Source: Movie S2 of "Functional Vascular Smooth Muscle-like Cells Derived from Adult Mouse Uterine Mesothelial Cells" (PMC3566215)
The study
The authors detach mesothelial cells from the surface of adult mouse uterine cords with trypsin, culture them in a medium meant to induce smooth muscle differentiation (serum, EGF, hydrocortisone), and test which markers and functions the cells have afterwards.

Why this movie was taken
It is one of a series in which different vasoactive agonists are added to the cultured cells; here the agonist is 10 µM vasopressin. Cells cultured for 15 days in the medium were aggregated into spheroids (on average 200–300 µm across), pooled at the centre of a well and left for 24 h to spread partly and form multilayered cultures. Single panel, phase contrast, no fluorescent marker, inverted microscope with a stage warmed to about 37°C. By the methods, one image every 20 s for 20 min, with the agonist added after 5 min; the printed clock runs from 0 to 20 min. Scale bar 200 µm.

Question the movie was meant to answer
Does the culture change in shape, size or position after vasopressin is added, and if so when, where and how much?

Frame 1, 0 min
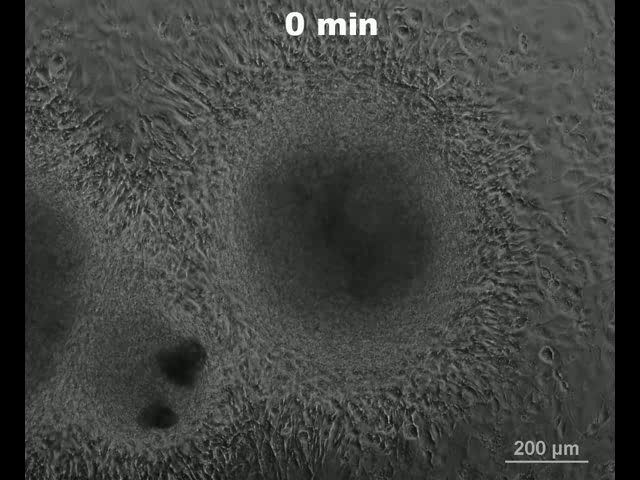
These spheroids of former uterine mesothelial cells have attached and begun to spread, and the experiment asks whether 15 days in the differentiation medium has given them a muscle-like response. In smooth muscle, vasopressin typically acts through V1a receptors and Gq: phospholipase C makes IP3, calcium rises, and calmodulin activates myosin light-chain kinase, while RhoA signalling helps sustain tension. If these cells have the receptor, the coupling and enough actomyosin, and are joined to one another, many small shortenings could add up to movement of the whole mass, resisted by its adhesions to the dish.

The culture is now at its pre-agonist baseline. The large aggregate keeps a thick core, roughly 400 µm across and dark because many cell layers block the light, surrounded by a thinner, densely packed skirt. At its margin, elongated cells point outward, as expected of cells migrating out and pulling on the substrate, and flatter, sparser cells lie beyond. A continuous cell sheet joins it to neighbouring aggregates, one containing two compact dense clumps, so force could probably pass between them. Elongated shape alone does not prove muscle identity, since fibroblast-like cells look similar, and a single frame cannot show whether the tissue is already drifting or contracting spontaneously.

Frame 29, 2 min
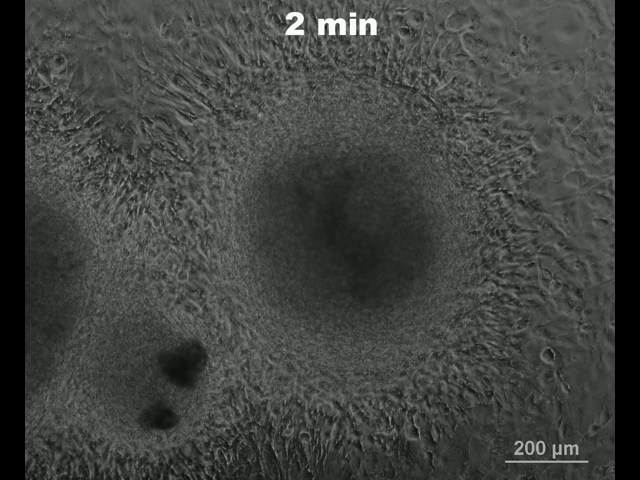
The culture stays mechanically quiet before vasopressin: the large core and its skirt keep their size, the two dense clumps keep their spacing, and the elongated cells in the notch between aggregates keep their shape and direction. The aggregates and an isolated rounded cell far out on the dish shift together by only about 5 µm, so this is probably stage drift and not tissue pulling.

This begins to answer the open question about spontaneous activity, as no contraction wave or steady shortening is visible so far. Quiet does not mean slack. Spread cells normally hold resting actomyosin tension, and here it is probably balanced by adhesions to the dish and to neighbouring cells. Migration at the margin, typically well under a micrometre per minute in such cells, would hardly show in two minutes. A later inward movement would have to exceed this shared drift and differ between core, margin and outlying cells.

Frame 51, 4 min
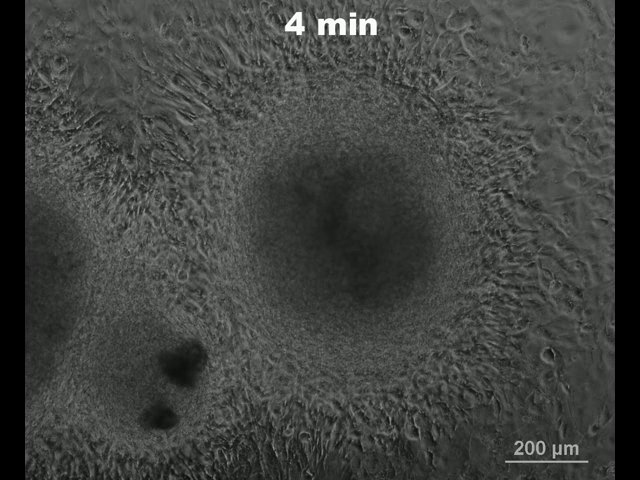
The culture does not visibly change in this last interval before vasopressin: the large core, its skirt, the two dense clumps and the outward-pointing cells all hold their size, spacing and direction. The isolated rounded cell out on the dish also stays put, so the small shared shift seen earlier has not continued, which fits stage settling better than a steady pull by the tissue.

About four minutes of stillness make frequent spontaneous contractions of the whole mass unlikely, although slower rhythms, or calcium changes too weak to shorten the cells, would escape phase contrast. Resting myosin tension is probably still matched by the adhesions to the dish and between cells. Because the cells are this steady, coordinated inward movement soon after the agonist goes in at 5 min would be hard to put down to ongoing spreading or drift, though without a vehicle control here, the disturbance of adding fluid would remain a possible contributor.

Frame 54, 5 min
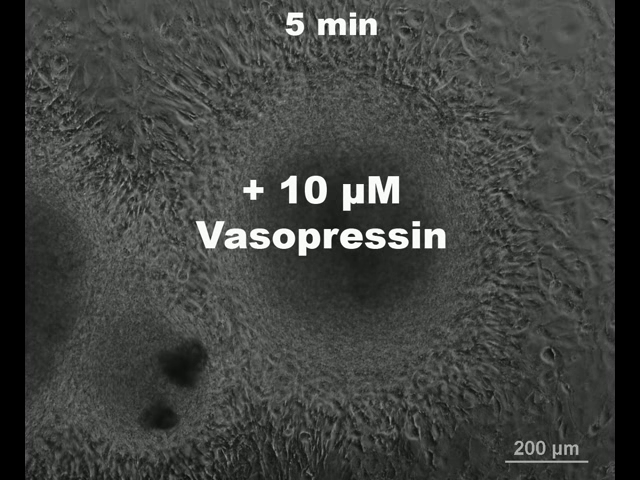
Vasopressin reaches the culture at about this moment, but the cells show no mechanical response yet. The two dense clumps keep their shape and spacing, the elongated cells around the skirt and in the notch hold their positions, and the isolated rounded cell has not moved. The visible edges of the large core also match the previous minute, though the printed label hides its middle. The resting force balance therefore seems to have lasted through the full baseline.

This says little about whether the cells can respond, because the peptide must first mix through the medium and diffuse into the layers. In smooth muscle, calcium then typically rises within seconds and shortening follows over seconds to minutes. At 10 µM, far above the nanomolar affinity of V1a receptors, vasopressin could also activate the related oxytocin receptor, so a contraction would not by itself identify the receptor.

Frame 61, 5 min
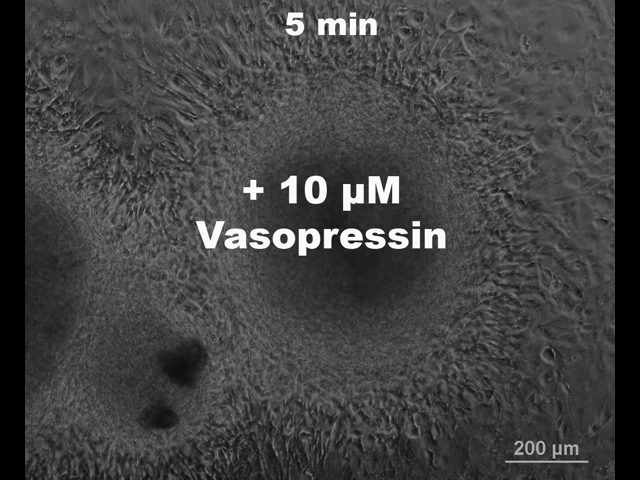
The culture starts to contract within about 40 s of vasopressin's arrival. Cells of the skirt around the large core are drawn inward from every side where they can be followed by about 2 µm, too little to catch by eye but several times the residual motion of the baseline. The label still hides the core itself. In the notch, cells on the neighbouring aggregate's side slide about 2 µm toward that aggregate, so both masses seem to be pulling. The isolated rounded cell out on the dish moves less than 0.5 µm, which argues against stage drift.

A delay of tens of seconds suits a receptor-driven response: the peptide has to mix, then IP3, calcium and myosin light-chain kinase have to act before cells shorten. It also suggests that many cells are activated at nearly the same time, since opposite sides of the skirt move together. Calcium and myosin are not reported here, so that pathway is inferred. The two dense clumps keep their spacing and shift only about 1 µm, as passengers would. The disturbance of adding fluid could in principle contribute, though it would more likely push the sheet one way than draw it toward a centre.

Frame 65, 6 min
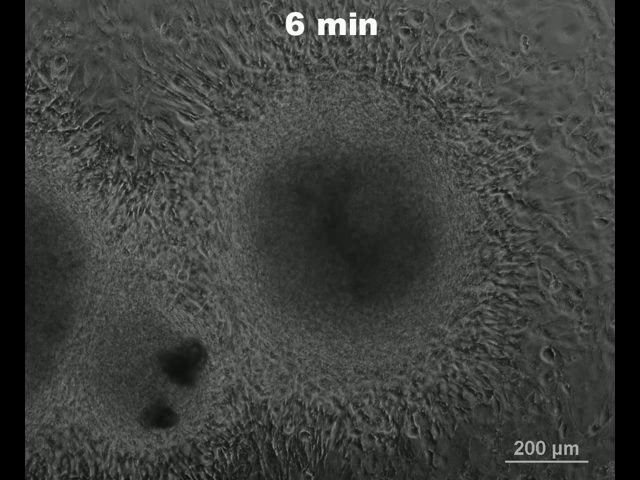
The large aggregate is now clearly contracting, about a minute after vasopressin. Its skirt has moved inward by about 3 to 4 µm on all sides and is travelling at roughly 4 µm per minute, far faster than the cells crept during the baseline. The skirt moves more than the thick core, whose edge hardly shifts, while flat cells on the open dish stay in place. The tissue within about 450 µm of the core's centre has lost nearly 2% of its area.

The neighbouring aggregate pulls as well. Its dense edge does not advance, but the skirt above it moves about 4 µm toward its own core, so the cells in the notch are being parted, some toward each mass. The two dense clumps move together by about 2 µm with their spacing kept.

Convergence on two separate centres is what many small shortenings in connected sheets would give, and neither stage drift nor a focus change produces it. The likely drive is calcium-activated myosin downstream of V1a or a related receptor. The thin skirt may move most because shortening adds up with distance from the centre, or because peptide reaches it first.

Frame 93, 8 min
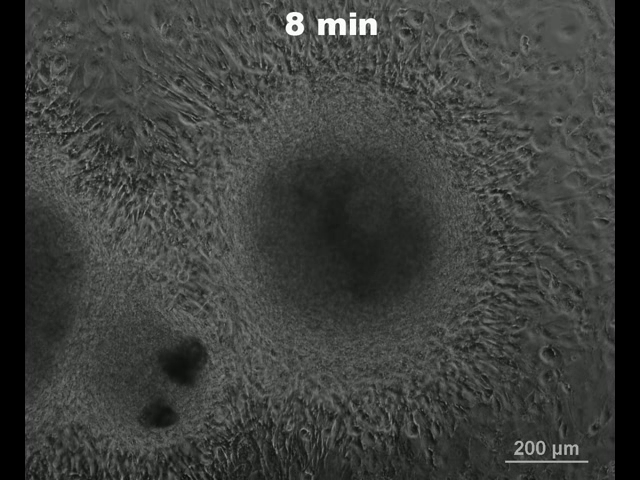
The culture has contracted strongly by about three and a half minutes after vasopressin, and most of the shortening occurred in this interval. The skirt around the large core has been hauled in by about 8 to 9 µm on average, up to about 11 µm on the side away from the notch, and the tissue there has lost about 4.6% of its area. The outer half of the core has moved in by about 4 µm and its centre hardly at all, so the mass gathers toward a fixed middle. The core also darkens gradually while the open dish does not, which probably means it is thickening as cells are drawn in.

The neighbour contracts too. Cells on its side of the notch have moved about 12 µm down and toward it, while those on the other side have moved about 8 µm toward the large core, so the notch widens and deepens. The two dense clumps are carried about 3 to 4 µm together without changing shape.

Movement is slowing, which fits rising resistance from adhesions and compressed tissue, or a falling drive after the calcium peak. The margin cells follow by about 6 µm while flat cells beyond them stay put, so the substrate holds the outermost cells and tension should be building across the margin.

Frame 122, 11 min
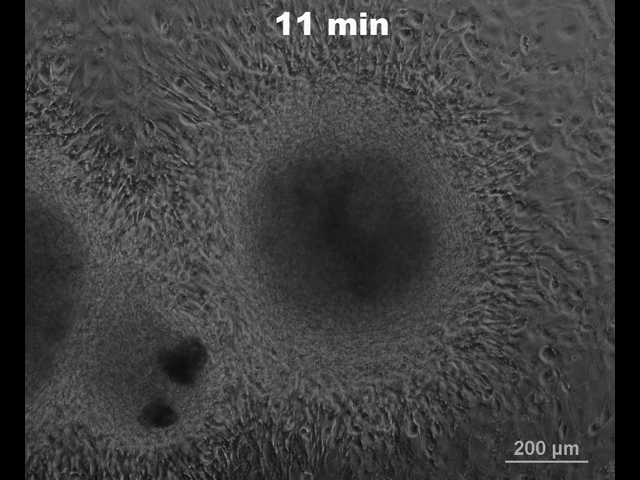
The contraction approaches its limit about six and a half minutes after vasopressin. The skirt of the large aggregate has now moved inward by about 10 µm on average, but only 1 to 2 µm of that was added since 8 min, and the area lost levels off near 5.4%. Opposite sides of the skirt, about 670 µm apart, have come closer by some 23 µm. The core's dark outline keeps its width even so, because the movement is greatest in the surrounding skirt and the core mainly becomes denser.

The neighbour keeps pulling on the notch, whose base has retreated about 9 µm from the open dish, and the two dense clumps ride along by 3 to 4.5 µm with nearly constant spacing.

A rise over a few minutes that slows toward a plateau resembles tonic smooth muscle more than a twitch. In vascular smooth muscle, calcium sensitisation through Rho kinase keeps force up after the first calcium signal fades (PMC5852517), and that could be happening here, although the movie reports only shortening. The plateau may instead be where constant myosin force is balanced by stretched adhesions at the margin.

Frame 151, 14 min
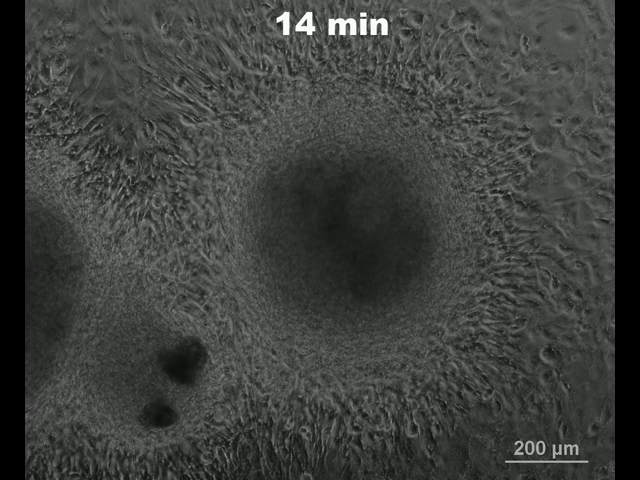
The culture holds its contraction about nine minutes after vasopressin. The skirt of the large aggregate stays about 10 µm inside its starting position with no net movement since 11 min, and the area lost, about 5.5%, is at its maximum. Cells at the margin facing the open dish remain drawn in by about 6 to 8 µm, while the rounded cell and flat cells beyond them have moved less than about 2 µm. The two dense clumps keep the same shifted position.

Holding still at a shorter length is an active state here, since the stretched margin and its adhesions would be expected to pull the tissue back out if myosin stopped. A calcium-sensitising route such as RhoA and Rho kinase is a plausible means of holding it, with vasopressin still in the bath. Crosslinking of actin or tissue that has settled passively could also keep the shape, and the movie cannot tell these apart.

The base of the notch still creeps away from the open dish, by about 2 µm since 11 min, so the neighbour or the bridge between the masses has not quite reached balance.

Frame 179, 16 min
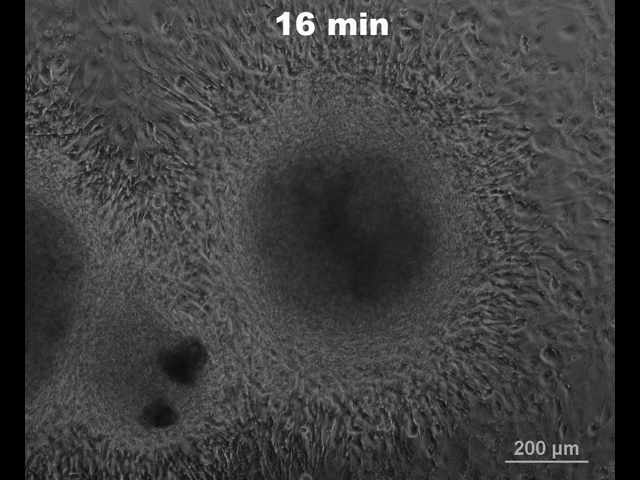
The large aggregate begins to relax slightly about twelve minutes after vasopressin, though most of its contraction is held. The skirt has eased outward by just under 1 µm since 14 min, in every direction, and still sits about 9 µm inside its starting position. The area lost has fallen from about 5.5% to 5%. Open-dish cells do not share this outward movement, so it is more than drift. The core stays denser than at baseline.

The drift outward is so slow, about 0.3 µm per minute against about 4 µm per minute on the way in, that it looks like a gradual decline in myosin activity and not a sudden release. Receptor desensitisation, with phosphatase regaining ground, would do this; so would slow yielding of cell junctions under load, or renewed spreading at the margin.

The notch does not relax with it. Its cells remain parted and its base stays about 12 µm from where it began, and the two dense clumps have barely started back. Tension in the bridge between the masses may therefore be holding on longer than tension around the free margin.

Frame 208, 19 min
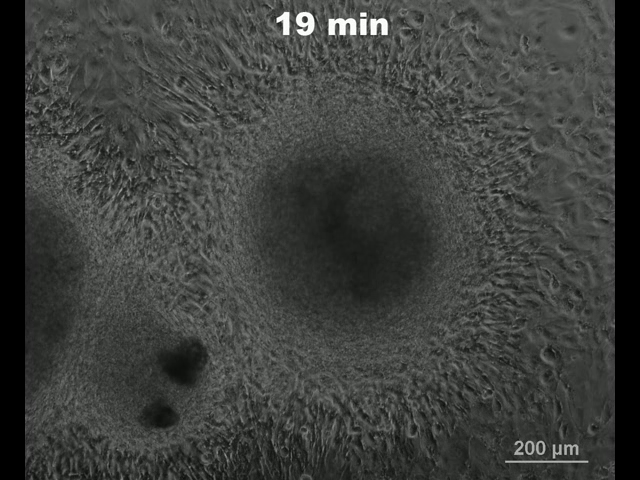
The culture continues to relax slowly about fourteen minutes after vasopressin and remains largely contracted. The skirt of the large aggregate has moved out by another 1 µm or so, leaving it about 8 µm inside its starting position, and the margin cells facing the open dish are easing back as well. The two dense clumps have returned by about 1 µm toward their original place, which suggests that the pull on them is also weakening.

The cells stay spread and attached, with no widespread rounding or tearing at the margin, so contraction has not broken adhesions on a large scale. Intact adhesions probably act as springs here, stretched during shortening and now drawing the skirt back as the drive declines. Active re-spreading by the margin cells could look the same.

The base of the notch behaves differently and has crept about 2 µm farther from the open dish, to about 14 µm in all. The tissue between the aggregates is thus still gathering inward while the free margin recovers, perhaps because cells there are pulled by two masses and have less dish adhesion to restore them.

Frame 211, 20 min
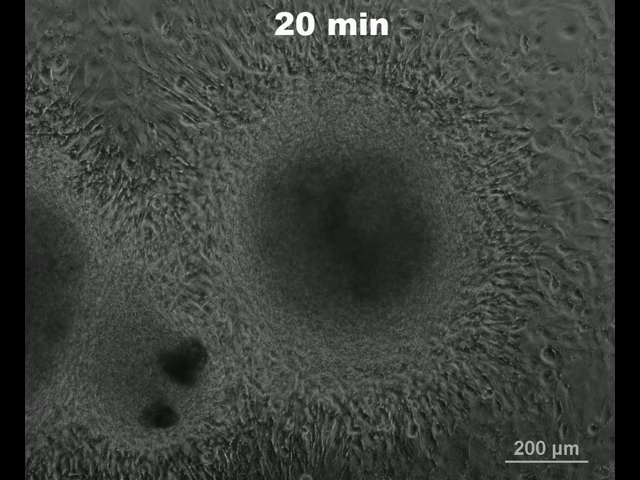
The culture ends the recording still contracted, about fifteen minutes after vasopressin, with only part of the shortening given back. The skirt of the large aggregate lies about 8 µm inside its baseline position, against about 10 µm at the maximum, and the tissue has lost about 4.4% of its area. The notch between the aggregates stays wider and deeper, its base some 14 µm farther from the open dish, while flat cells on the dish are where they began to within about 2 µm.

For the movie's question, the answer is yes: the culture shrinks toward its own centres after vasopressin, beginning within about 40 s and spread over several minutes. The displacement is small beside the width of the aggregate, so it is seen in the cells of the skirt more than in the diffuse border of the core.

A response of this kind shows that the cells have a receptor for the peptide, coupling to contractile machinery, and connections that add their shortening together. Vasopressin can also activate oxytocin receptors (PMC6975768), so at 10 µM the receptor is not identified. Contraction also does not by itself prove smooth muscle identity, since myofibroblasts can contract to agonists too.

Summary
These former mesothelial cells form thick, multilayered cores joined by a continuous sheet, with elongated cells pointing outward at the margin. In smooth muscle, vasopressin at V1a receptors raises calcium and RhoA activity and activates myosin; in cells that are joined together, small shortenings can add up to movement of the whole mass.

From 0 to 5 min the culture was mechanically quiet apart from a shared shift of a few micrometres, probably drift. Within about 40 s of vasopressin's arrival at 5 min, the skirt around the large core began to move inward from all sides, at up to about 4 µm per minute. Half of the shortening was done about a minute and a half after addition and about 80% by 8 to 9 min. It levelled off between 11 and 14 min with the skirt about 10 µm in, then eased by about a fifth by 20 min. The neighbouring aggregate pulled toward its own core, so the notch between them widened and deepened. Flat cells on the open dish hardly moved.

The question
The movie answers this: the culture contracts after vasopressin. The tissue within about 450 µm of the large core's centre loses about 5.5% of its area at the maximum and 4.4% at the end. Opposite sides of the skirt, about 670 µm apart, come closer by about 25 µm. Movement is largest in the skirt (10 µm on average, up to 15 µm on one side), about 5 µm in the outer core, under 1 µm at the core's centre and near zero on the open dish. The core's dark outline keeps its width and the core darkens slightly, so the change is easy to miss by eye. Convergence on two centres with the dish cells still cannot be drift, and blur alone does not produce it.

The movie has no vehicle control of its own. In the same series, a culture given endothelin-1 after both its receptors were blocked, and one given angiotensin II, show no convergence by the same measure, so adding fluid is not enough. Cultures given endothelin-1, oxytocin or KCl do contract. These are single movies, and the receptor and the myosin step are inferred.

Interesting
The contraction rises over minutes, holds and then declines slowly, like tonic smooth muscle. Calcium sensitisation through Rho kinase can maintain force after the first calcium signal fades (PMC5852517), and desensitisation could explain the decline. Confidence in the time course is high, in the mechanism low. Calcium imaging, a V1a blocker, an oxytocin-receptor blocker and a Rho-kinase inhibitor would test it.

The base of the notch kept retreating, to about 14 µm, while the free margin was already relaxing. The bridge between the masses may hold tension longer, or have less dish adhesion to pull it back. I am confident of the difference but not of its cause. Laser cutting the bridge and the margin at 20 min and comparing recoil would test this.

The two compact dark clumps were carried 3 to 4.5 µm with nearly constant spacing, then partly returned. They look like passengers in contracting tissue, and could be unspread spheroids or dying cells. Viability dyes and staining for smooth muscle and mesothelial markers would show whether cells there can contract.

